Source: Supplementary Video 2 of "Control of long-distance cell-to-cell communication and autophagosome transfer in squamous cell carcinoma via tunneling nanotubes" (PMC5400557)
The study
The authors grow cell lines derived from human head and neck squamous cell carcinomas and study tunneling nanotubes (TnTs), thin membrane tubes that connect cells at a distance: how they are assembled, what they contain and what regulates them.

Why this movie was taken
It belongs to the basic time-lapse description of TnTs in these lines. It shows live SCC40 cells, a line with a mixture of epithelial-like and mesenchymal-like cells, on a flat culture surface. No treatment is stated. The image is a single greyscale panel that looks like phase contrast, with no fluorescent marker. Scale bar 50 µm. There are 28 frames; no clock is printed and the frame interval is not stated.

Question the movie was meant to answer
How do thin connections between separate cells arise, and what do the cells involved do before and during this?

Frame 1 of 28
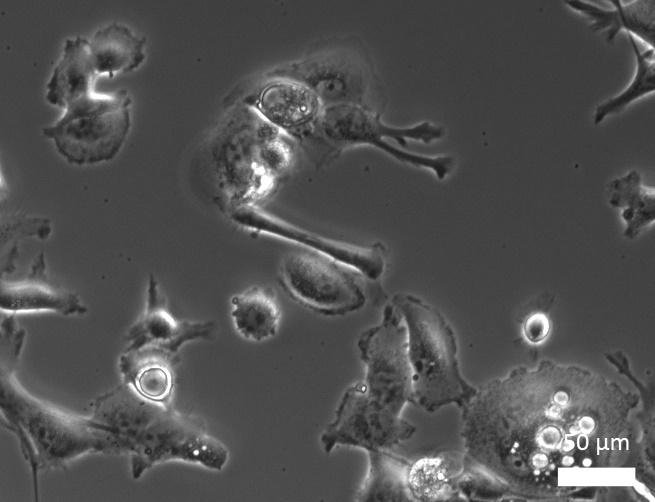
These are squamous carcinoma cells, probably SCC40, spread sparsely enough that neighbours can touch, separate and reach across open substrate. Epithelial-like cells spread broad lamellae, driven by branched actin, and hold neighbours through adherens junctions and desmosomes. Mesenchymal-like cells stretch along one axis, with actin pushing the front while myosin II retracts the rear.

In other cell types, a tunneling nanotube arises either when a filopodium-like protrusion reaches another cell, or when two touching cells move apart and draw out a membrane thread containing actin. The movie can help separate these routes, although phase contrast cannot show a tube's cytoskeleton or whether its ends are open.

Both cell forms are present now. A central cluster with a thin, wide lamella borders a spindle-shaped cell whose far end is broadened, and an oval cell lies close along its flank. Another cell in the cluster extends two long arms with widened tips, too thick to be nanotubes and more likely exploratory protrusions. Some cells look stressed or unusual: one broad, flat cell holds large vacuoles, and a granular, sharply bounded body in the cluster could be a vacuole or an engulfed cell. I see no unambiguous nanotube bridging separate cells yet, but the close contacts around the spindle cell could supply one if those cells part.

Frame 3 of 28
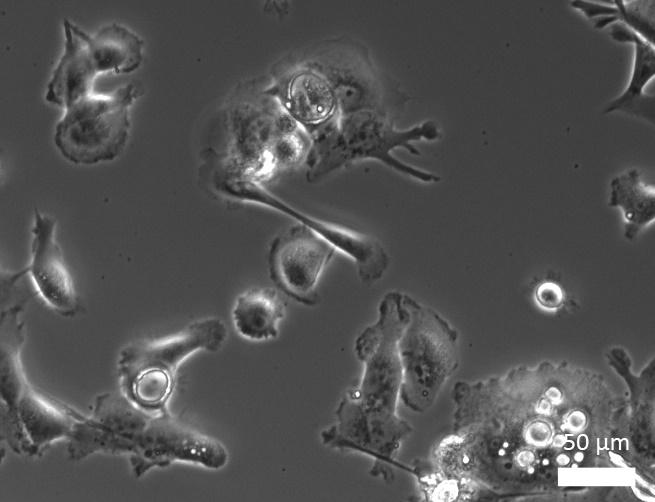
The cells are trying out contacts and dropping them faster than they build bridges. The right-hand cell of the pair below the spindle cell pulled its pointed corner off the vacuolated cell, leaving a clear gap and no visible thread. Its junction there was probably weak enough to peel away cleanly, so parting alone does not guarantee a tube. The spiky cell above the ringed vacuole stretched until its tip reached the small ruffled cell, then drew back slightly, again without a resolvable strand.

Three links are better candidates. At the left edge, a cell that was stretched flat has shortened and turned, and a short tapering strand now points to its neighbour. Below it, a stretched cell sends straight, dark processes onto the broad cell under the ringed vacuole; they lie over that cell and are probably arms. Near the bottom, the bright granular cell has a taut process running to the left-hand cell of the pair, which may be only a trailing retraction arm.

The spindle cell's outer tip narrowed, then spread a new lamella, consistent with alternating contraction and actin-driven protrusion. The two-armed cell reshaped and branched its arms, which supports an exploratory role.

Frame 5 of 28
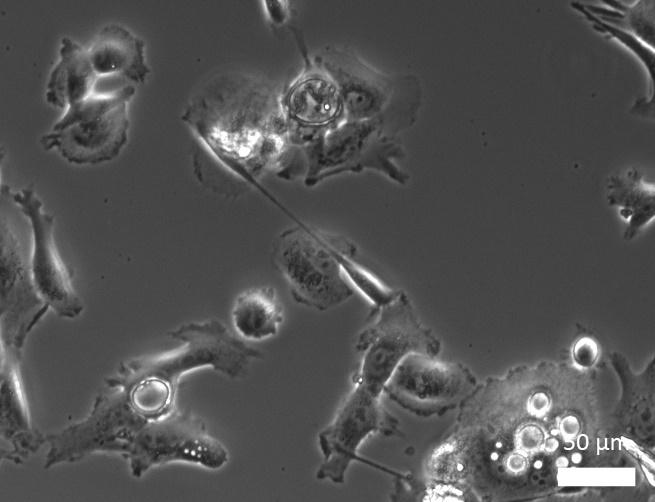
The spindle cell is drawing out a candidate nanotube by the separation route. Its waist thinned steadily into a straight, taut thread while its ends moved apart: one slid along the central cluster and spread a lamella, and the other moved past the oval cell to reach the top of the lower group. Opposed traction at two adhesive ends probably pulls cytoplasm out of the middle, leaving membrane around a cytoskeletal core. I cannot tell whether this is one cell stretched between two fronts or two cells parting; only the second would make it an intercellular bridge.

A compact cell has also arrived above the cluster, its tapering process meeting the cell over the ringed body, so contact by extension is plausible there too. The two-armed cell quickly withdrew its long arms and spread a lamella, consistent with probing.

The left-edge strand gave way to broad contact between the neighbours, so it was probably a transient tether. Below it, the stretched cell contracted to a narrow spindle within one frame and took its dark processes off the broad cell, leaving no visible thread. The bottom process persists, its far end now less clearly joined to the granular cell.

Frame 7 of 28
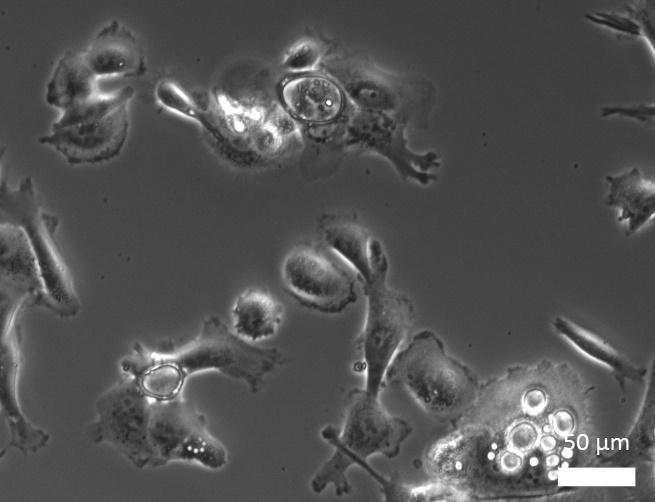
The candidate nanotube failed: its ends kept pulling apart, the thread stretched thinner, and then it disappeared within a single frame interval, leaving no visible strand. Tension probably exceeded what its membrane and core could bear, or one end let go; the frames cannot distinguish breakage from fast retraction. Both ends survive as cell-sized bodies. The upper one contracted into a teardrop at the edge of the cluster, while the lower one spread a lamella beside the oval cell. My earlier doubt now shifts toward two cells parting, with the thread a short-lived intercellular bridge, although without visible nuclei a torn single cell remains possible.

The compact cell's process shortened as its body moved onto the cluster, so that extension probably served as an anchored towline rather than a lasting tube. In the lower group, the upper cell is now drawn to a narrow neck against the cell beneath it, a new separation-route candidate. The bottom process persists.

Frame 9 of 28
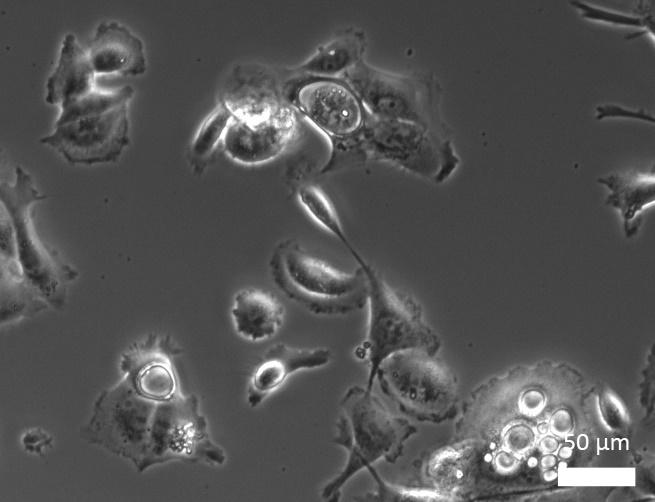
A new candidate bridge is forming by separation. The motile body left by the broken thread polarised, extended a thin front toward the central cluster and crawled away from the upper cell of the lower group. Its narrowing rear now joins that cell through a long, tapered thread. Traction at the front probably draws out the still-adherent rear contact; this could equally be a retraction tail, since its thick base suggests cytoplasm is still being pulled in.

The other survivor rounded up, lost its visible link, then elongated along the cluster's flank. Independent behaviour of both ends strengthens the case for two cells, though motile anucleate fragments remain possible. These cells do shed pieces: at the lower left, a cell with a long arm withdrew and left the arm's foot behind as a small ruffled fragment. The neck between the upper and lower cells of the group also thinned but held.

By contrast, the spiky cell at the ringed vacuole stretched to a narrow process, then detached and contracted without a visible strand. Similar pulling thus either draws out a link or breaks it, probably depending on adhesion strength and pulling rate.

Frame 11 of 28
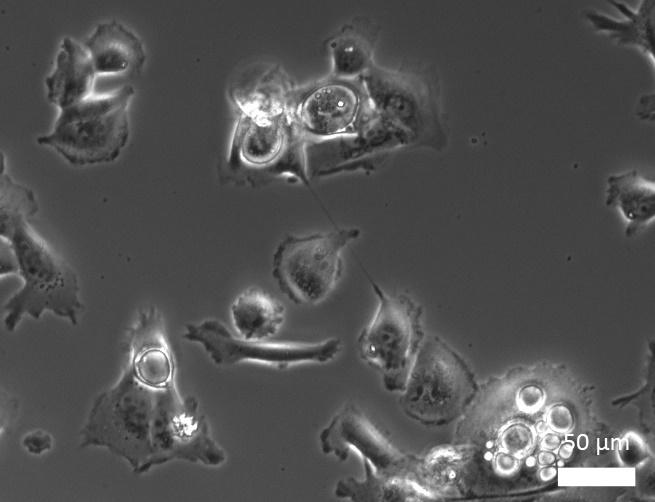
The separation route has now produced the movie's most convincing candidate nanotube. The motile body spread a fan-shaped front against the central cluster and settled into its edge, while the upper cell of the lower group stayed behind. Their tapered link was drawn first into a taut strand, then into a very thin thread roughly 85 µm long. Its thick base has drained into the cell bodies, and each end now rises from a small cone, as expected for a tether under tension; this weakens the retraction-tail reading, though continuity inside remains unknown.

The oval cell pushed a blunt protrusion across the thread without visibly bending it. The thread is therefore probably suspended above the substrate, as described for nanotubes in other cells, although it could be touching that cell.

The neck to the cell below instead released without a visible strand. Losing that anchor may have let the upper cell contract and shift its load, but the thread survived. Nearby, a small contracted cell re-extended into a bipolar spindle, showing how quickly these cells change migratory shape.

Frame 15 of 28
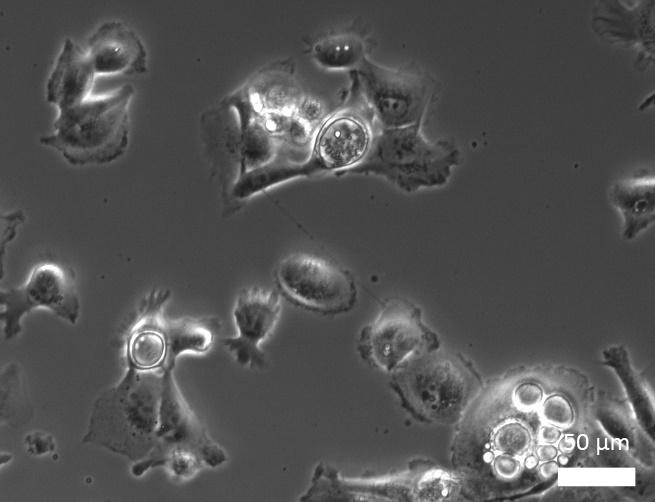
The candidate nanotube has become a long-lived tether whose ends follow their moving cells. At the cluster, its anchor shifts along the margin with a dark, elongated cell, and the thread stays straight while lengthening from about 80–85 to 105 µm. Both basal cones have largely disappeared as it thins, so membrane and core were probably drawn from them. A small bead now sits on the thread, possibly a cytoplasmic swelling, though I cannot show transport. The oval cell withdrew its protrusion and turned without visibly deflecting the thread, which strengthens the case for suspension above the substrate.

The nearby spindle cell behaved differently: it extended to the ringed-vacuole cell, held a long, straight shape, then abruptly shortened into a small body at that contact. Its free end probably lost adhesion under contractile tension, leaving no visible thread. The ruffled cell beside it then elongated with fringed protrusions. Thus rapid shape change can accompany either a lasting link or clean release, probably depending on whether both ends stay anchored.

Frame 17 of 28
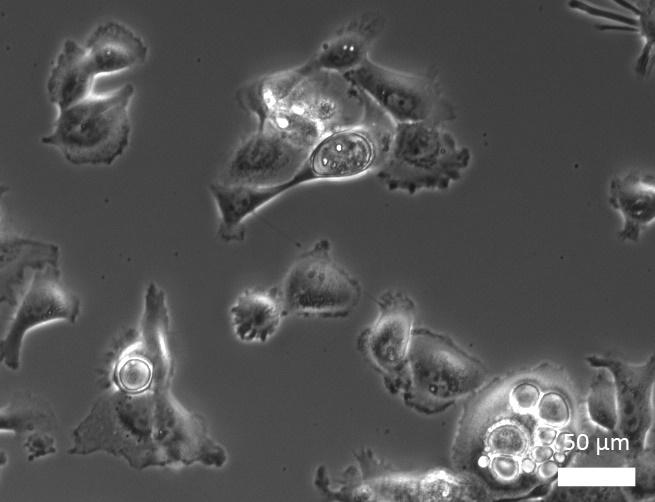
The candidate nanotube holds at roughly 105 µm while both anchoring cells remodel, so it no longer seems to need its ends to keep separating. The dark elongated cell briefly spread a broad lamella, then contracted into a triangular front. Its anchor shifted with it and the thread swung without visibly going slack. The bead stays about 30 µm from this anchor, so there is still no sign of transport. The oval cell pushed a ruffled, then knobbed protrusion and now lies across the thread's path. Segments on either side remain nearly aligned, which fits suspension over the cell, although a new attachment cannot be excluded.

At the top of the cluster, contact forms the other way. The compact cell and the granular body were separated by a visible gap of roughly 10–15 µm; both sides put out short protrusions, and a stubby tapered arm now joins them. This is contact by extension, but over a short distance.

The ringed body stretched from round to oval along the elongated cell's axis, so the two are probably mechanically coupled. The small fringed cell rounded up and keeps short contacts with the oval cell. Beside the ringed vacuole, the shortened cell re-extended a long process within two frames.

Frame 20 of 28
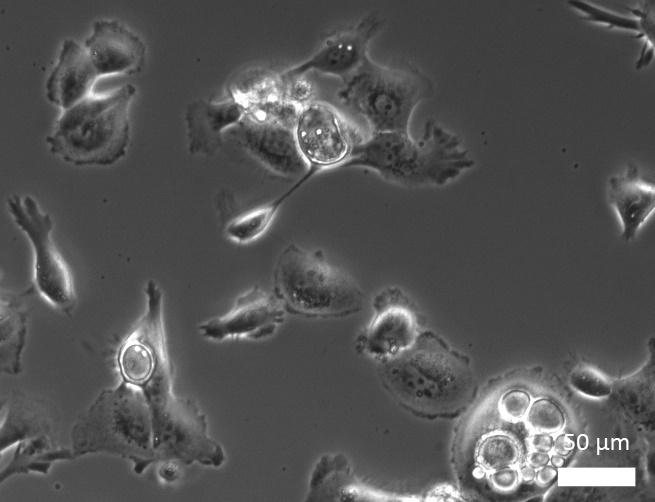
The older candidate nanotube still hangs from the cluster side while its anchoring cell draws out a second strand. A faint, straight segment runs from beside that cell to the oval cell, and its bead was last seen at the oval cell's margin, still about 30 µm from the cluster. The stretch beyond the oval cell has become invisible, so the far end may still reach the upper cell of the lower group or may now be held by the oval cell. That upper cell has become compact and phase-bright, perhaps because its adhesion or tension changed.

The elongated cell's front contracts into a teardrop, and its broad neck to the ringed body narrows to a taut strand about 30–35 µm long, which may still be one cell's process. The ringed body rounds up, then lengthens on another axis as the neck thins, consistent with the pull between them changing. Above it, the compact cell's arm to the granular body narrows into a strand about 20–25 µm long as the two draw apart.

At the left edge, a cell contracts away from its neighbour without a visible thread, then repolarises with a forked front. Below it, a cell moves over the shed fragment and extends a tapered process onto the broad cell under the ringed vacuole, a second contact made by extension.

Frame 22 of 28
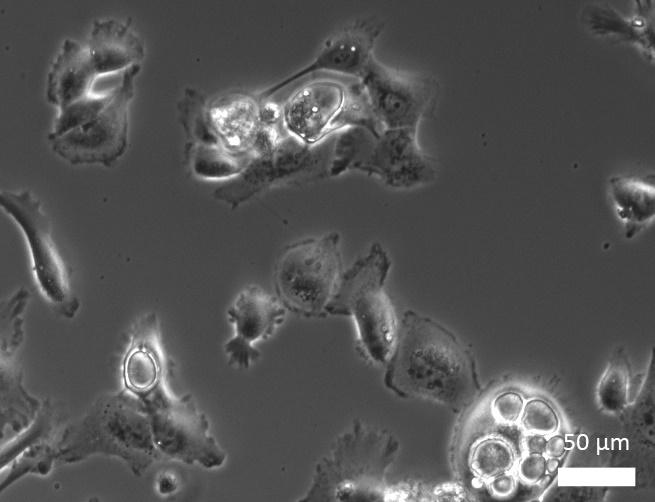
The older candidate nanotube persists: a straight, faint thread crosses the gap between the cluster's margin and the oval cell in both new frames, although the teardrop beside its anchor has moved. A small dark bead now lies about 20 µm from the cluster margin, against about 30 µm before. If it is the same bead, it is moving toward the cluster or the thread is being taken up at that end. The line points to the upper cell of the lower group, but I cannot trace it past the oval cell.

The newer strand was instead taken back. The teardrop cell was drawn to the cluster's edge within one frame and its neck shortened away, which favours a contractile process of one cell over a bridge. With that pull gone, the ringed body became angular, probably under a changed load from its neighbours.

Above it, the link between the compact cell and the granular body has lengthened to about 40–45 µm. It is being drawn out between two cells already in contact, which makes it a possible new tether. The upper cell of the lower group lost its compact shape, re-elongated and pushed a front against the oval cell, so contact formed by crawling. At the lower left, the process that touched the broad cell has widened into broad contact, not a tube.

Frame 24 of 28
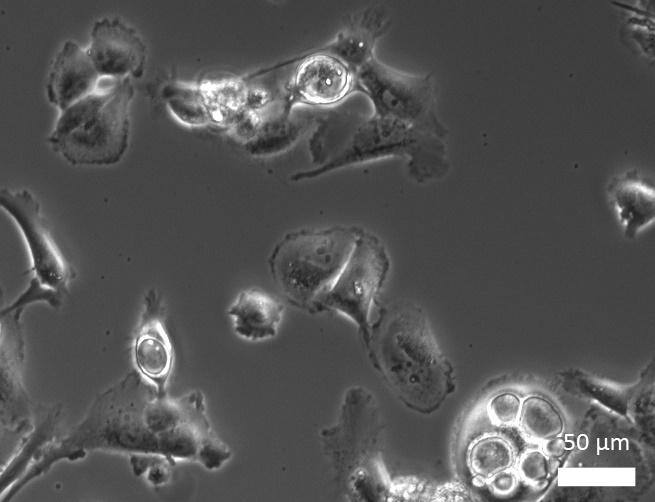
The long thread is being lost from the cluster side, but it has not gone. Its bead is now only about 10 µm from the cluster margin, half the earlier distance, and a faint, straight segment still leads from it toward the oval cell before fading in the gap. Either the cluster is taking up the thread or the bead is travelling along it; phase contrast cannot separate these. The segment's straightness suggests that its far end was still held. The neighbouring edge cell withdrew its pointed front within one frame.

Meanwhile the link above the ringed body was drawn thinner and longer, from about 40–45 to 60 µm, as its cell and the granular body moved apart. It stays anchored at both visible ends, so it is now the best new tether candidate. The ringed body rounded up as the cells below parted from it, leaving a concave edge typical of tension between anchors.

Contact also formed in other ways. The oval cell and its neighbour flattened along a straight border, possibly the start of a junction, while the neighbour's rear narrowed to a neck with the flat cell, which peeled cleanly off the vacuolated cell. At the left edge, a cell extended a thick arm to the spindle cell and broadened the contact.

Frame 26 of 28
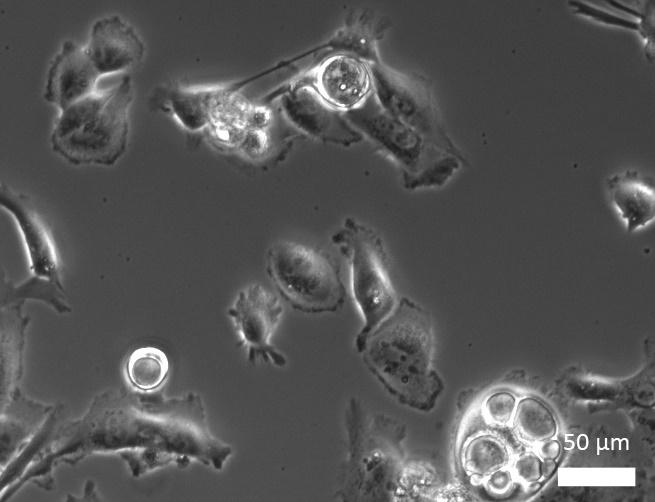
The tether above the ringed body is still a good nanotube candidate: it holds at roughly 60–65 µm, straight and anchored at both visible ends, while the cells around it rearrange. It now carries a slight swelling, possibly cytoplasm, with no evidence of transport. The older, longer thread is down to a remnant: its bead lies against the cluster's margin, and the straight segment beyond it, still visible one frame ago, has almost vanished.

Below, the two right-hand cells pulled in their spread arms and lined up. A dark cell, probably the one that lay between the granular and ringed bodies, moved under the ringed body within one frame. A tapered process now runs from the edge of this cell and the ringed body back toward the granular body, a possible second tether left by that move.

The straight border between the oval cell and its neighbour did not last. The neighbour contracted, then elongated with a ruffled front away from the oval cell, and the border opened without a visible thread, as expected for weak adhesion. Its rear still overlaps the flat cell.

The ringed-vacuole cell lost its stalk and pointed tip within one frame and rounded into a sphere, probably through lost adhesion; mitotic rounding or death cannot be excluded.

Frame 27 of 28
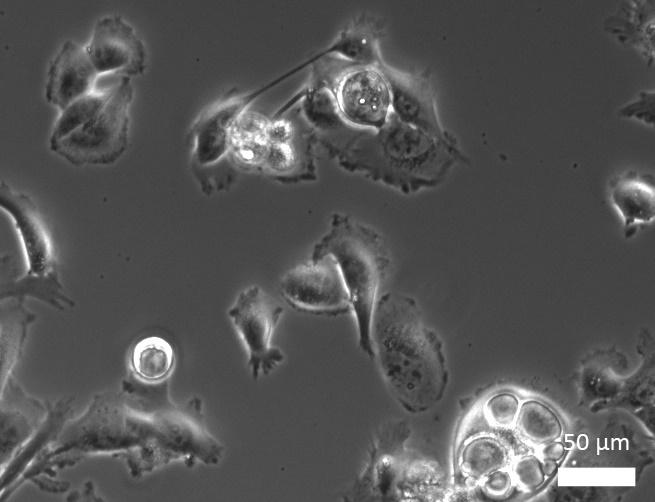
The tether above the ringed body survives another rearrangement, still straight and about 60–65 µm long, so its anchors can move without breaking it. At one end the dark cell on the granular body's outer side shifted inward and spread a lamella, and the thread now runs more clearly into this cell than into the granular body. At the other it rises from a pointed, compact cell. The swelling is no longer distinct; it may have flattened or drained into a cell. The second process shortened to roughly 25–30 µm and remains thick, more like a cell arm than a nanotube.

Below, the right-hand cells respread a broad ruffled lamella, and the ringed body developed a point toward their border, suggesting local pulling.

The oval cell and its neighbour regained a straight border, so their contact is reversible. The neighbour's rear is now a long tail along the flat cell, probably a retraction tail. The rounded ringed-vacuole cell stays spherical, now above a broad lamella.

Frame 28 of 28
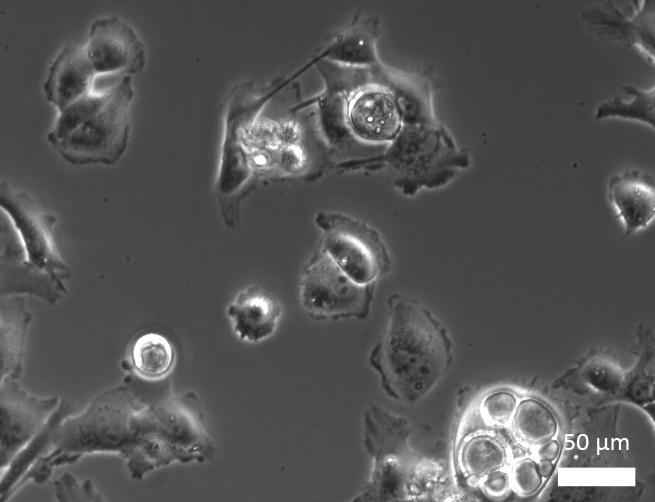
The tether above the ringed body ends the movie intact and now shortens without slackening, from about 60–65 to 50–60 µm, as its anchoring cells draw closer. It is therefore probably under tension, with membrane and core flowing back into the cells. The dark cell elongates beside the granular body and spreads a lamella beneath the thread. The second process now ends visibly short of the granular body, so it is no bridge.

Below, the right-hand cells retract much of their lamella, and the ringed body loses its point and rounds up, consistent with released pull. The oval cell's neighbour withdraws its whole tail from the flat cell, leaving no visible thread, which supports a retraction tail. It contracts into an oval body while their shared border holds.

Overall, the convincing candidates were thinned and lengthened by cells moving apart. One began at the rear contact of a departing cell; the other began as a short arm that closed a small gap before the cells separated. Both stayed straight while their anchors shifted. Whether either is open-ended or truly intercellular remains unproven.

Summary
These squamous carcinoma cells crawl, adhere and contract, so contacts between them are repeatedly made, stretched and released. Probably, actin-driven fronts pull while adhesions hold the other end. The frame interval is unknown, so times are frame numbers. By frame 5 the spindle cell's waist had thinned to a thread, which was gone by frame 7. From frame 9 a motile body crawled from the lower group to the central cluster, drawing its tapered rear link into a thread about 85 µm long by frame 11 and 105 µm by frame 15. Its whole span could be followed to frame 17; the part between the cluster and the oval cell persisted through frame 22, and a straight remnant to frame 25. Its bead stayed about 30 µm from the cluster in frames 15–18, then lay closer, at 20 µm in frame 22 and about 5 µm in frames 25–26. This suggests uptake of the thread or movement along it, if it is the same bead. A shorter strand was retracted by frame 21. A link at the top of the cluster, first seen in frame 17, lengthened to about 60 µm by frame 24 and persisted, shortening slightly by frame 28. Most other contacts parted without a visible thread.

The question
The movie answers partly. Its clearest candidate formed by separation: cells touched, one polarised and moved away, and the adherent rear contact thinned into a straight thread (frames 7–17, especially 9–11). Beforehand the cells crawled, elongated and changed partners; during thinning, the tapered bases drained as the anchors parted. The later cluster tether combined both routes: a short arm closed a gap of about 10–15 µm (frames 15–17), then the cells parted and drew it out (frames 18–24). Another extension, at the lower left in frame 20, widened into broad contact instead. Long exploratory arms made no lasting bridge. In the study's SCC38 recording, threads are likewise drawn out behind departing cells, and one buckles once released; the straightness of the threads here therefore suggests both ends were held. A review describes these two formation routes and defines nanotubes as actin-supported, open-ended and suspended above the substrate (PMC13237313). Phase contrast cannot establish cytoskeletal content, open ends, or whether every strand joins two cells.

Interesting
First, the vacuolated cell's largest vacuoles grew from roughly 17 to 30 µm while its spread width shrank from about 115 to 70 µm (frames 1–28). This could be macropinosome fusion, methuosis-like stress or senescence. I am sure of the enlargement, not the cause. Dextran uptake, LAMP1 and viability dyes would help separate these.

Second, the granular ringed body stayed sharply bounded and travelled with the cluster, while rounding and elongating as its neighbours moved. It might be an engulfed cell, as cell-in-cell events are known in oral squamous carcinoma (PMC9280122), or a large vacuole; confidence is low to moderate. Membrane and nuclear labels with confocal stacks, plus ROCK inhibition, would test this.

Third, a three-cell group apart from the cluster barely moved while nearby cells migrated and swapped contacts. This may reflect stronger junctions in epithelial-like cells; the behaviour is clear, the explanation is not. E-cadherin and vimentin staining after tracking, then E-cadherin knockdown, could show whether adhesion state determines who draws tethers.

